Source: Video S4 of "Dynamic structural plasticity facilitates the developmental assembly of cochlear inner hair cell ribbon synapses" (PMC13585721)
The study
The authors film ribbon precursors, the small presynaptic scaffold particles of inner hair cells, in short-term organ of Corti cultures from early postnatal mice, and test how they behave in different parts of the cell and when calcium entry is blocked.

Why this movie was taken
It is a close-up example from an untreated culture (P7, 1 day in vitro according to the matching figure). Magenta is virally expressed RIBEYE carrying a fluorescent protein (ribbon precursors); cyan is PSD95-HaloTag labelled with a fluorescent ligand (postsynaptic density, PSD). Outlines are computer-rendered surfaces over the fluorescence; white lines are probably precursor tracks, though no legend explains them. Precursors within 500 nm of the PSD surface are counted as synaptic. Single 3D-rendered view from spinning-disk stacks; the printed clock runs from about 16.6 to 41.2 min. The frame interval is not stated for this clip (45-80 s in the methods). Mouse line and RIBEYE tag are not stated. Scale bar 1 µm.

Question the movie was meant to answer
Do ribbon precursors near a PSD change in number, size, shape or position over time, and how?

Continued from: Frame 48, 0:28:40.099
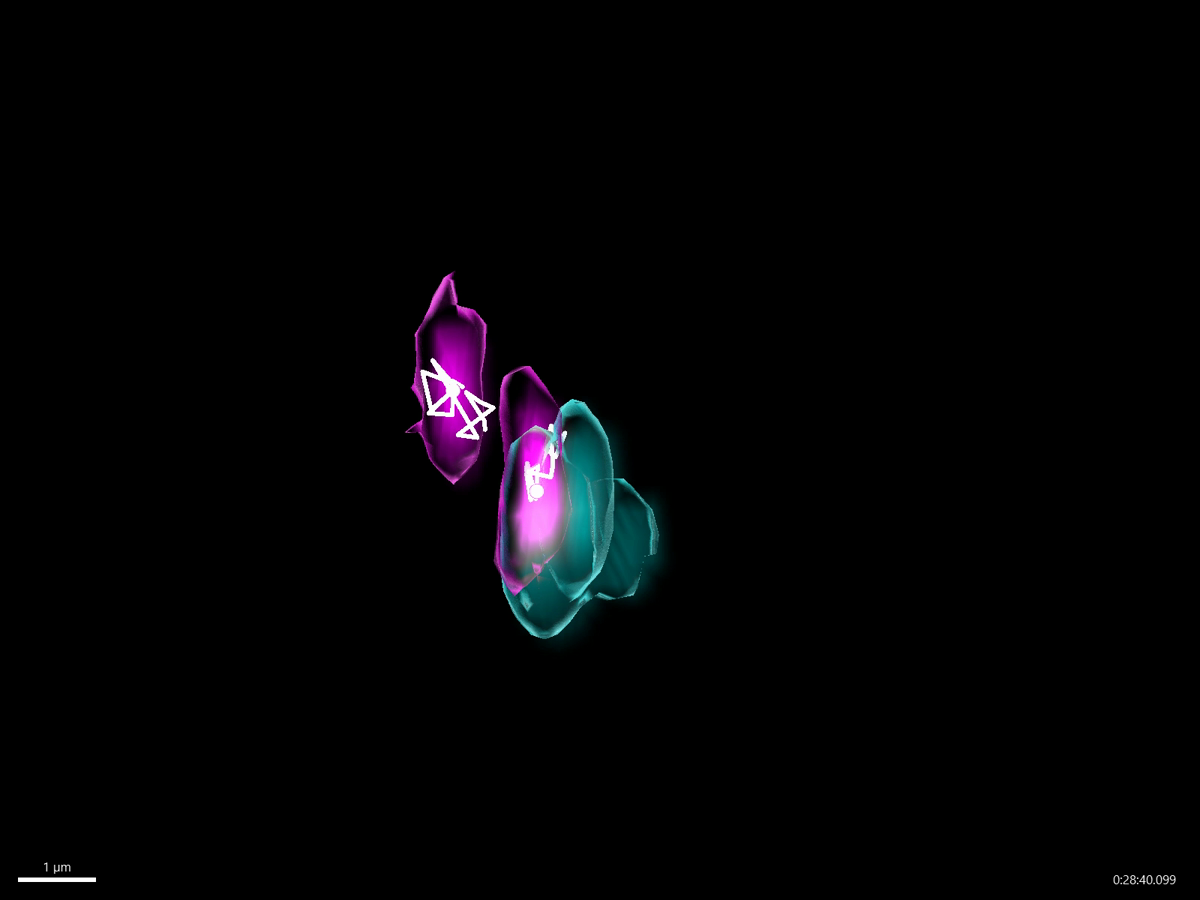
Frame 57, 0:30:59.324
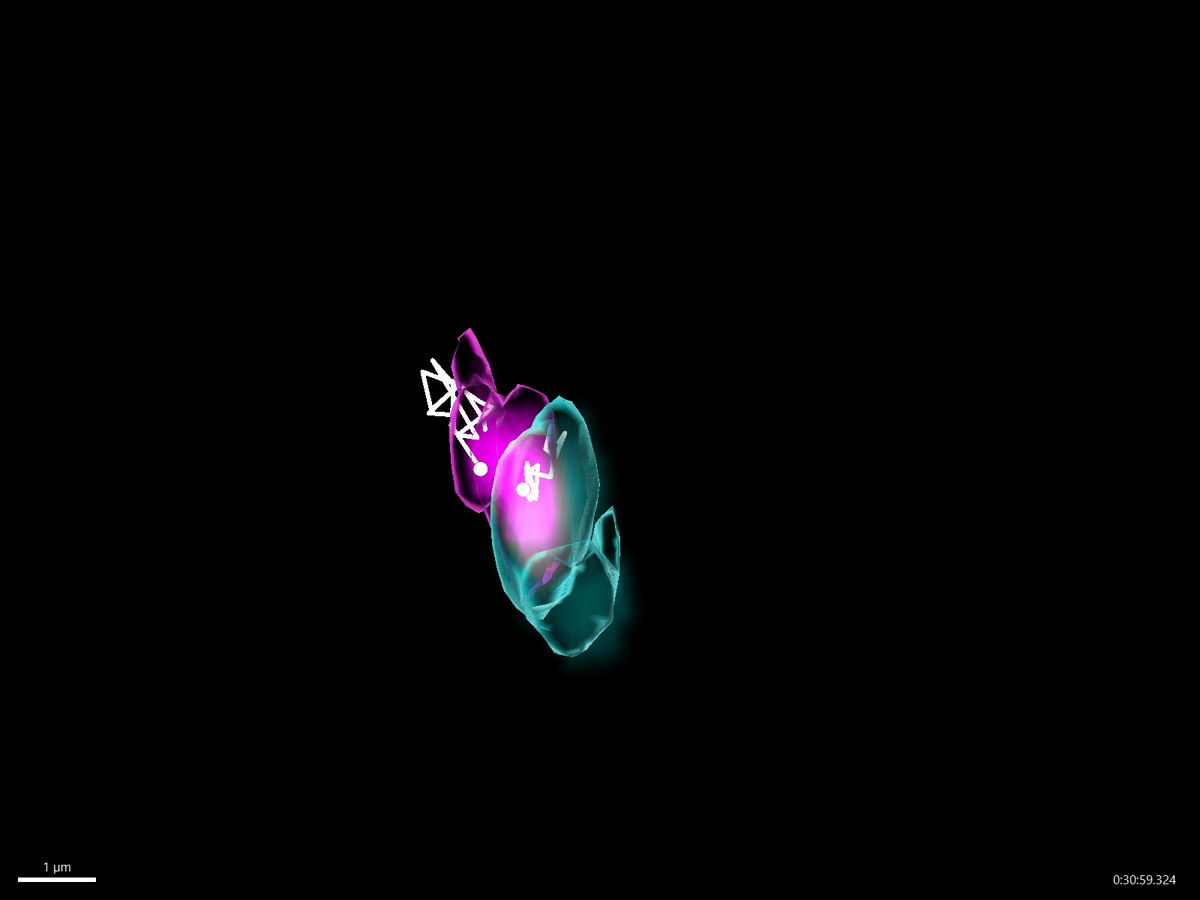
The outer precursor travels back to the contact and meets its partner more closely than in any earlier encounter. It covers about 0.5 µm in the first 46 s, pauses, then moves another 0.7 µm, while the partner stays within about 0.2 µm of its place over PSD95. Centre spacing falls from about 1.7 to 1.3, then 0.6 µm. The RIBEYE outlines first touch at a thin point during the pause, then overlap with nearly continuous signal. Separate tracks remain, so this may be docking or the start of fusion; earlier contacts reversed.

Because the partner hardly moves, the approach is not shared drift. The inward run fits a microtubule pull or a chance excursion within the corral, perhaps followed by capture at the active zone. The outer precursor is again within synaptic range.

The third PSD95 lobe shrinks to a sliver as a lower lobe forms, while the neighbouring densities themselves keep their places in the unmasked signal. Shifting segmentation therefore explains the change better than PSD95 spreading or rotation of the contact.

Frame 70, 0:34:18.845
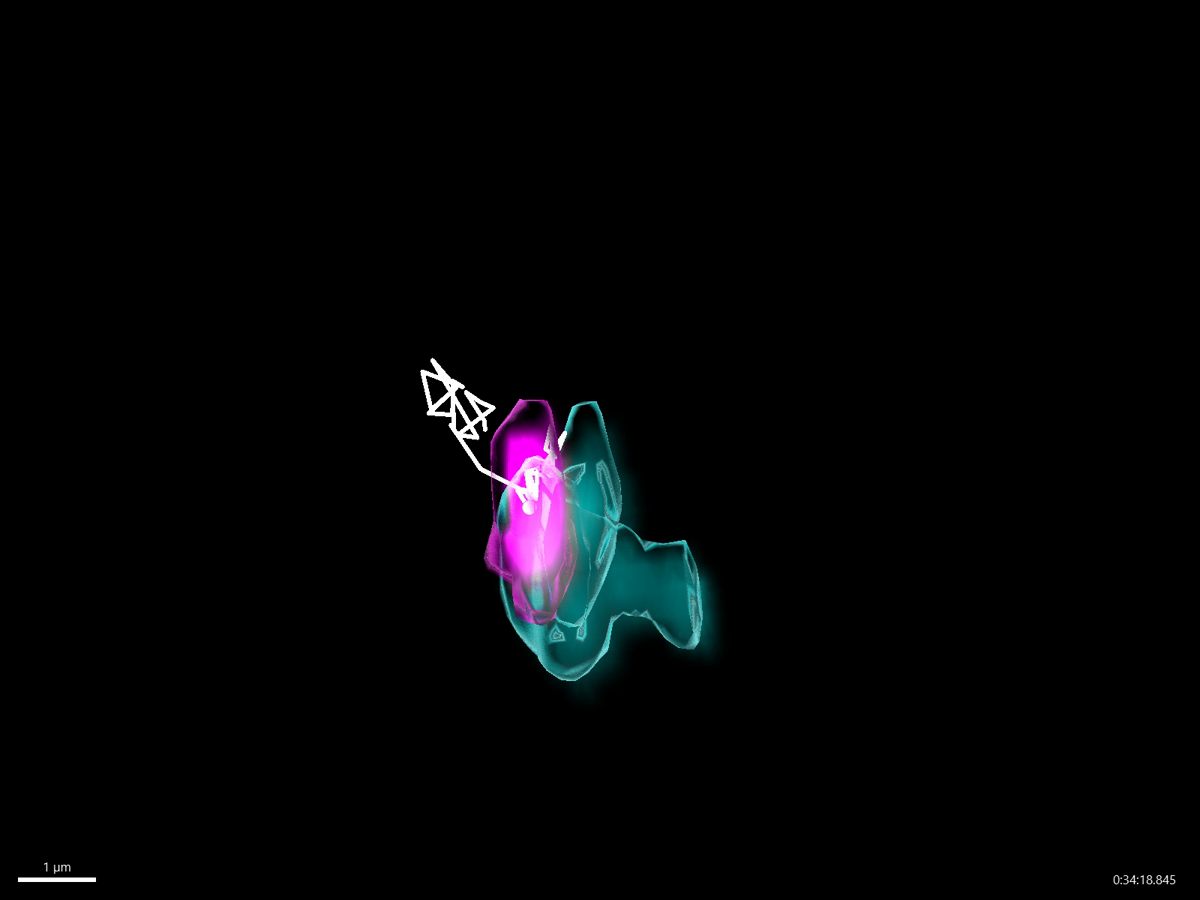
The two precursors most likely fuse, turning the last encounter into the first lasting union at this contact. By the next stack, about 46 s later, the outer precursor has covered the remaining 0.6 µm, its track joins its partner's, and only one RIBEYE body remains. It stays single for more than two minutes, whereas earlier contacts had parted by the following stack. The bright RIBEYE core is longer and larger than the partner's alone, as expected if material is combined, but a core about as large appeared during the reversed encounter at 19:58, so size alone does not prove pooling; persistence is the stronger evidence. Tight docking or overlap in depth below the resolution limit still cannot be excluded.

The union forms at the partner's position and then shifts only 0.1 to 0.2 µm per step, so the PSD-associated precursor probably acted as the anchored acceptor. RIBEYE's self-binding could seal such a contact, leaving fewer but larger ribbons. The changing outline length does not show growth.

The PSD95 side lobe extends, retracts and extends again, which favours a neighbouring patch joined intermittently by segmentation over steady PSD growth.

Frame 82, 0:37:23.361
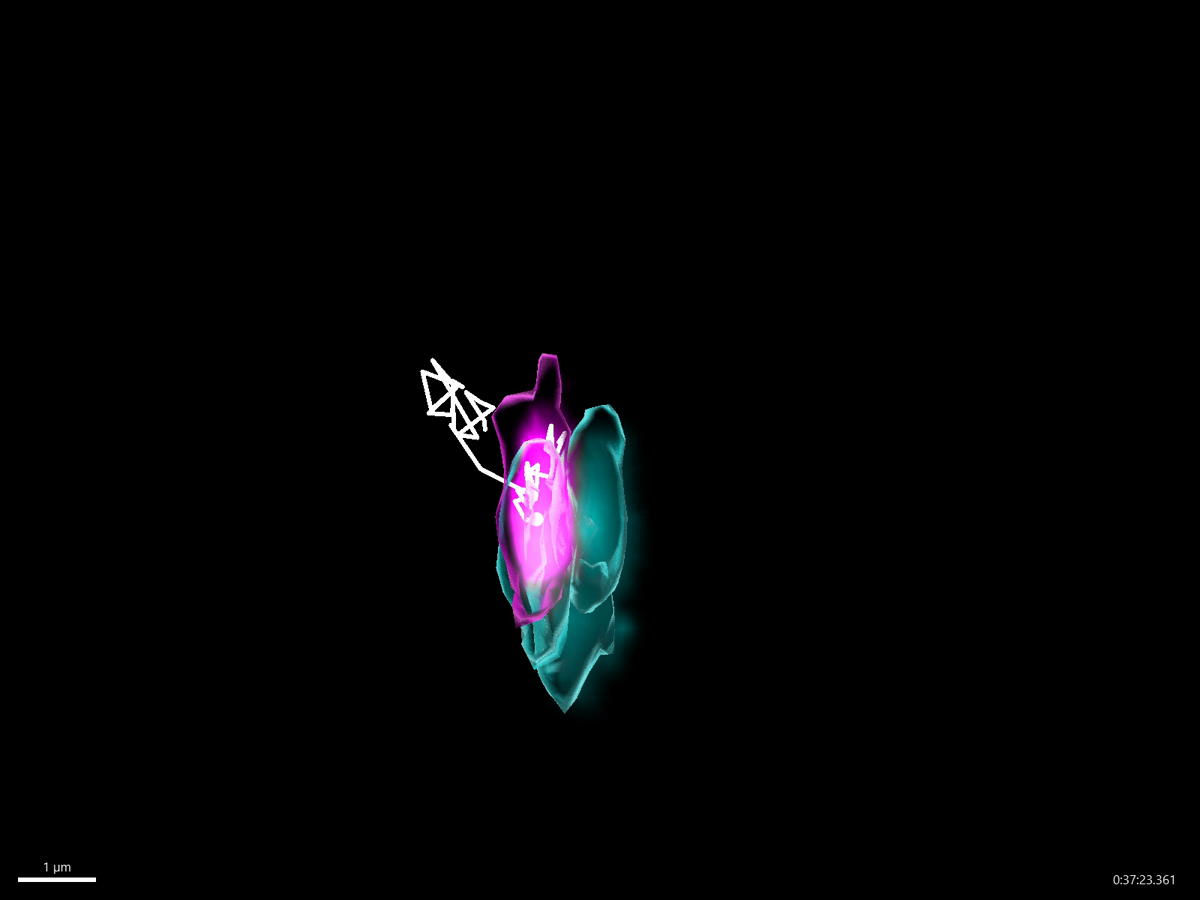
The fused RIBEYE body holds together and stays over the PSD95 density, so fusion now looks more likely than another temporary encounter. No second core or track reappears, and the union has lasted nearly six minutes, well beyond the earlier contacts. That also passes the working criterion used in zebrafish hair cells, where two precursors count as fused if they can no longer be resolved and stay together for at least five minutes (PMC12286606). Overlap below the resolution limit is still possible, but two independently wandering precursors would probably have separated by now.

The ribbon still jiggles by about 0.1 to 0.3 µm between the sampled times and ends within about 0.2 µm of where it began, without the outer precursor's earlier micrometre-scale excursions. This fits a larger particle held by active-zone scaffold, probably involving bassoon, though neither the anchor nor its strength is visible. Thin projections appear first at one end and later at the other without a bright core, so they are more likely rendering changes than budding.

The PSD95 side lobe is gone within a minute and does not return in its extended form during this interval, while the main density remains divided into lobes. This further weakens the idea of steady PSD growth.

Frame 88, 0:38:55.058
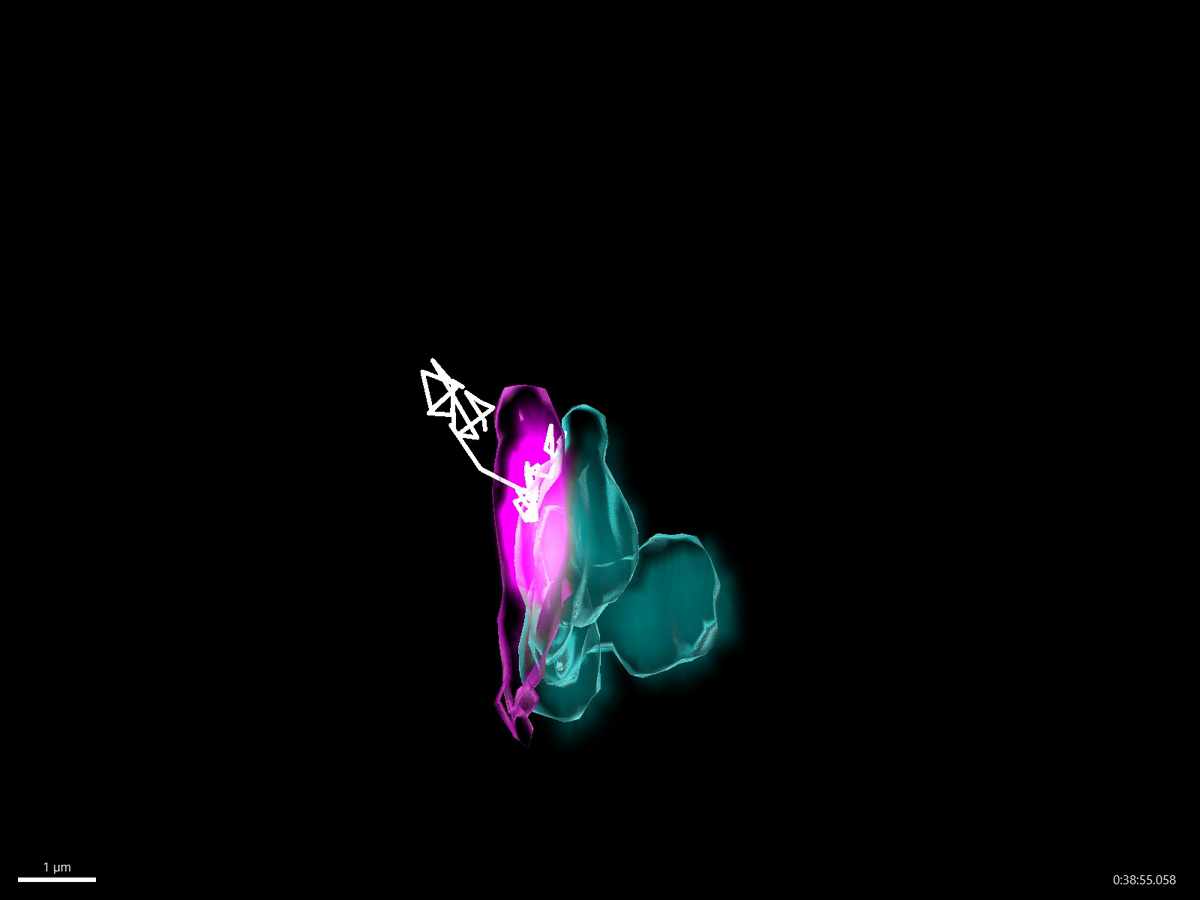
The united RIBEYE body remains a single ribbon at the contact, now for more than seven minutes, which further strengthens fusion over temporary docking. Its bright core moves by only about 0.1 to 0.3 µm and still partly overlaps the PSD95 density, as expected for a larger particle held at the active zone. No second core or track separates. A thin, dim tail more than a micrometre long appears at one end in the last 46 s, but without a bright core it is weak evidence for budding and does not show ribbon growth.

The PSD95 side lobe returns, broader than before, on the side away from the outer precursor's former position. It is more than a micrometre across and appears between two stacks, probably too fast for new PSD assembly. A neighbouring density newly included in the outline is the best reading, because the unmasked PSD95 signal shows close neighbours in that place before and after. The RIBEYE and PSD95 outlines expand together, so shared blur or a segmentation change probably contributes.

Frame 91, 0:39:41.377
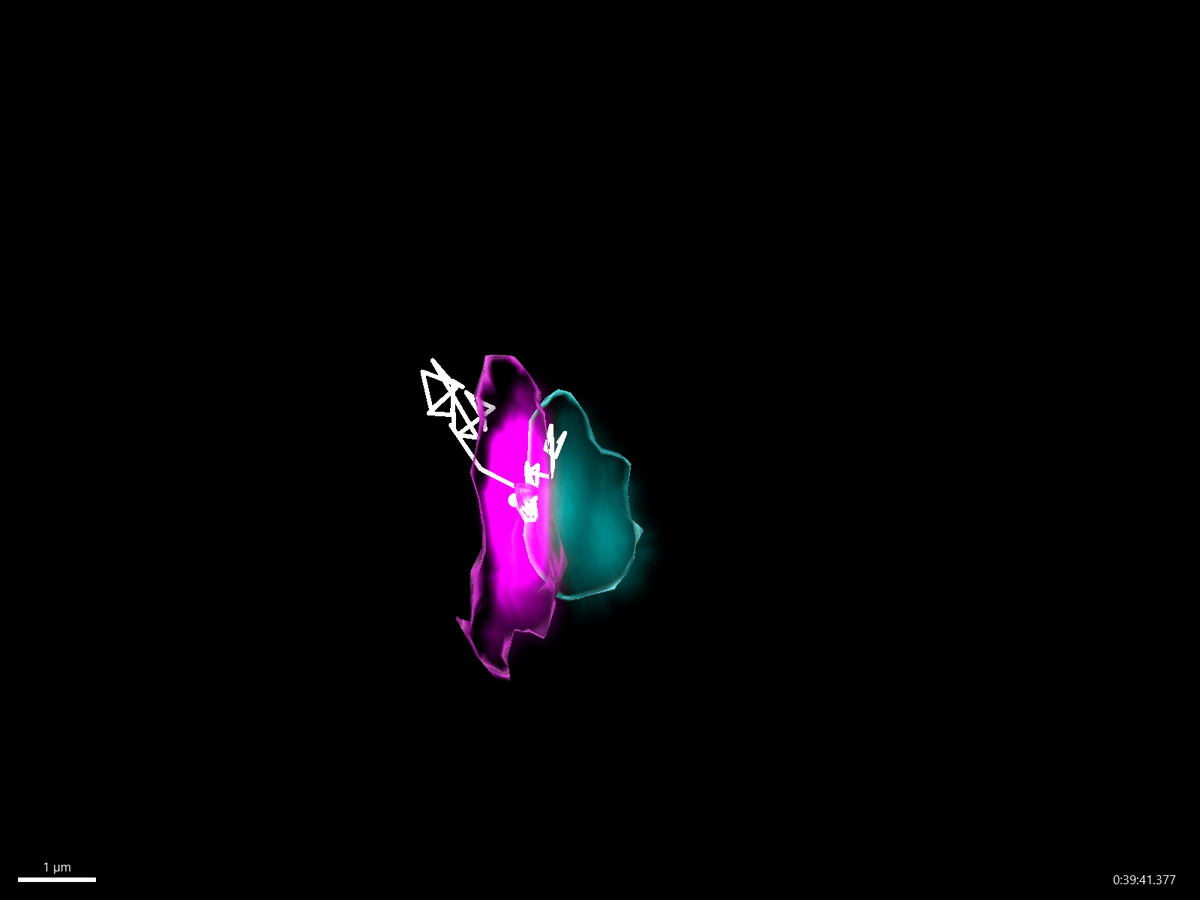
The united RIBEYE body stays whole and beside the PSD95 density, now about eight minutes after the precursors merged, so fusion remains the best reading. The thin tail is gone within 46 s and left no separate RIBEYE body, which argues against budding. The bright core looks broader and longer, but its size and total RIBEYE signal hardly change in the companion movie without surfaces, and no further precursor has visibly joined. The apparent broadening is therefore a rendering effect, partly because PSD95 no longer overlies it, rather than ribbon growth.

The ribbon core and main PSD95 body both shift by roughly 0.2 to 0.3 µm in a similar direction and still overlap at their edge. PSD95 patches several micrometres away move about 0.15 µm the same way, so drift explains much of this shared movement and it is not good evidence for trans-synaptic coupling.

The broad PSD95 side lobe, the lower lobe and the lobe behind the ribbon all drop out of the outline, leaving one compact body. The unmasked PSD95 signal is still present in all these places, including behind the ribbon, so this is a segmentation change and not scaffold disassembly or loss of the ribbon's postsynaptic partner.

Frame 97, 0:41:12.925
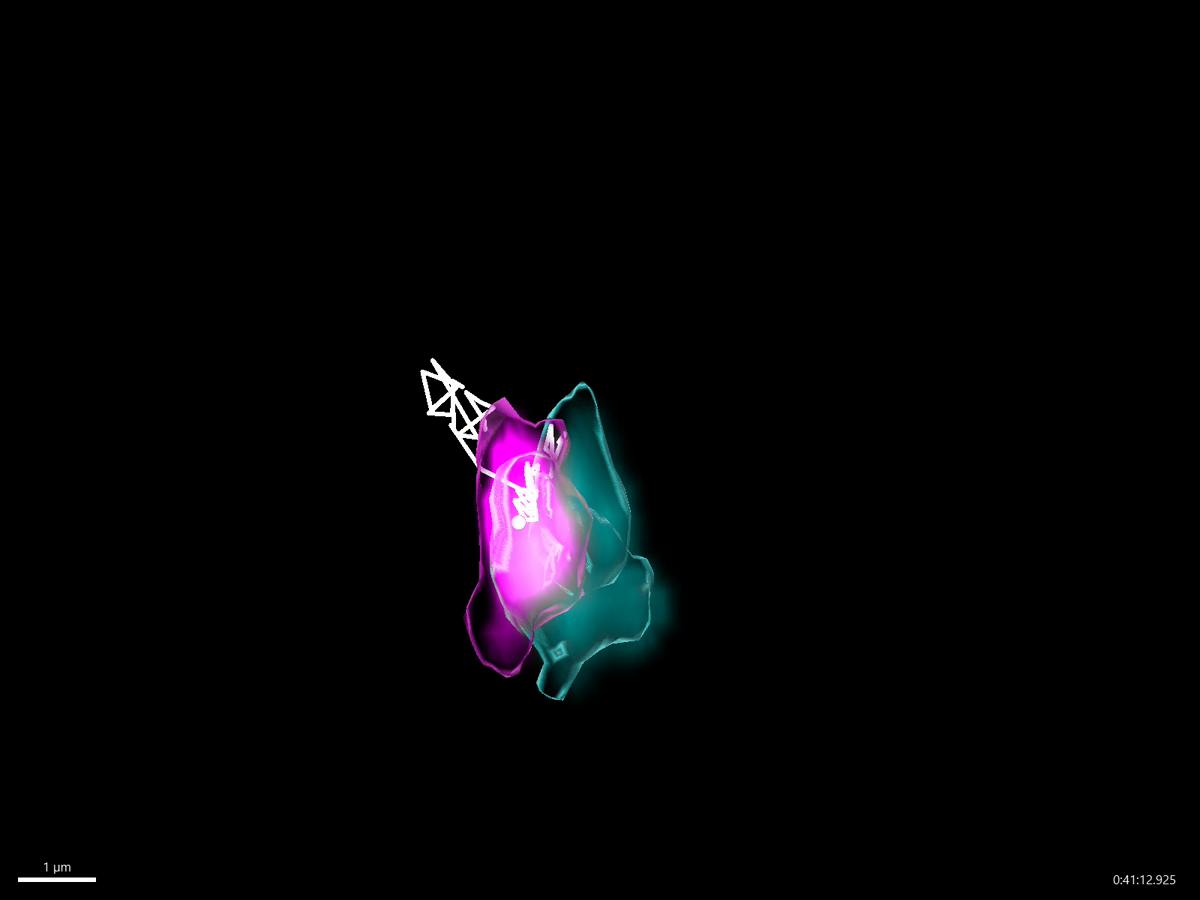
The two precursors end the movie as one ribbon-like RIBEYE body facing the PSD, still undivided more than nine minutes after they merged. Its track shifts only about 0.3 µm, consistent with anchoring, probably by active-zone scaffold. Its outline shortens from about 4 to 3 µm within 45 s, then partly lengthens again, supporting my view that the earlier broadening was not growth. In the last step the RIBEYE core also becomes broader and its signal rises by more than a third. That is probably too fast for synthesis, and no further precursor is seen to join, so changed focus or orientation is likelier. A dim bulge at one end has no separate bright core, so budding is not supported.

The compact PSD outline was also temporary: PSD95 lobes reappear below the main density and overlap the ribbon within 45 s, then change shape but persist. The unmasked PSD95 signal keeps the same row of neighbouring densities, so returning segmentation fits better than new scaffold assembly, and overlap in this view cannot prove closer apposition.

Overall, repeated reversible encounters ended in probable fusion, reducing two precursors to one. This is one contact, so it shows neither how common fusion is nor what drives it.

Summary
At this developing inner hair cell contact, RIBEYE precursors supply scaffold for the presynaptic ribbon, opposite the afferent bouton's PSD95 density. Two precursors begin with continuous signal at 16:38, one over the PSD and one at its edge. They separate by 18:26, meet again at 19:58, part at 20:44, meet at 21:30, and part again by 22:16, when the outer one steps about 1.1 µm away. It then wanders within a region about a micrometre wide, with another brief approach near 27:09, while its partner makes mostly smaller movements and stays over PSD95. The outer precursor returns by 30:59, and by the next stack, at 31:44, the two tracks join and one RIBEYE body remains. It stays single beside the PSD until 41:12, more than nine minutes. This fits confined motion, probably from microtubule pulling or a loose tether, followed by capture and RIBEYE self-association at an anchored partner. None of those mechanisms is visible. The PSD95 side lobes that come and go are most likely neighbouring densities that the rendered outline includes only at times; the unmasked PSD95 signal in the companion movie shows them throughout.

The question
Yes for number and position; only partly for size and shape. Two precursors become one, most likely by fusion, after several reversible encounters. The frames at 16:38, 20:44 and 28:40 show the pair joined, then apart at changing distances; 30:59 shows the final approach; 34:18, 37:23 and 41:12 show a single body and joined tracks. The union outlasts the five-minute criterion used for fusion in zebrafish hair cells (PMC12286606). The outer precursor moves in and out of probable synaptic range, while its partner remains PSD-associated. The merged core looks larger, as expected from pooling, but a core about as large appeared in the reversed encounter at 19:58, and signal and outlines fluctuate too much to measure growth. Lasting fission is not shown. Tight docking below resolution remains possible, and one contact cannot give frequencies or test calcium dependence.

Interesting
First, several close encounters reverse before one lasts, so touching may not be sufficient for fusion; orientation, surface-bound vesicles or a local signal could set the threshold. Earlier work in these cells left open whether apparent fusions intermix material or are reversible interactions, for example through shared vesicles (PMC11042220). Confidence is moderate, because projection may mimic contact. Faster super-resolution imaging, plus photoconverting one precursor's RIBEYE to detect exchange, would test this.

Second, the outer precursor repeatedly turns back within about a micrometre, while its partner moves about half as far per step. Before the final approach, the outer one's mean squared displacement rises only from about 0.21 to 0.28 µm² between lags of 46 s and four minutes, as expected for confined motion, though position error adds to the plateau. This suggests a perisynaptic corral, for which actin cages have been proposed (PMC11042220), and a separate active-zone anchor. Confidence is moderate for confinement, low for its cause. Three-dimensional displacement analysis with microtubule or actin disruption, and in bassoon mutants, could separate these causes.

Third, the precursors and PSD95 sometimes shift together along the long axis of the bodies (near 21:30, 24:00 and 39:41), which might suggest trans-synaptic coupling. PSDs several micrometres away often shift the same way in those intervals, so whole-field drift along the optical axis is the simpler explanation, and coupling is not supported here. Subtracting the motion of distant PSDs as built-in fiducials, then disrupting adhesion proteins such as neurexins, would test whether any coupling remains.

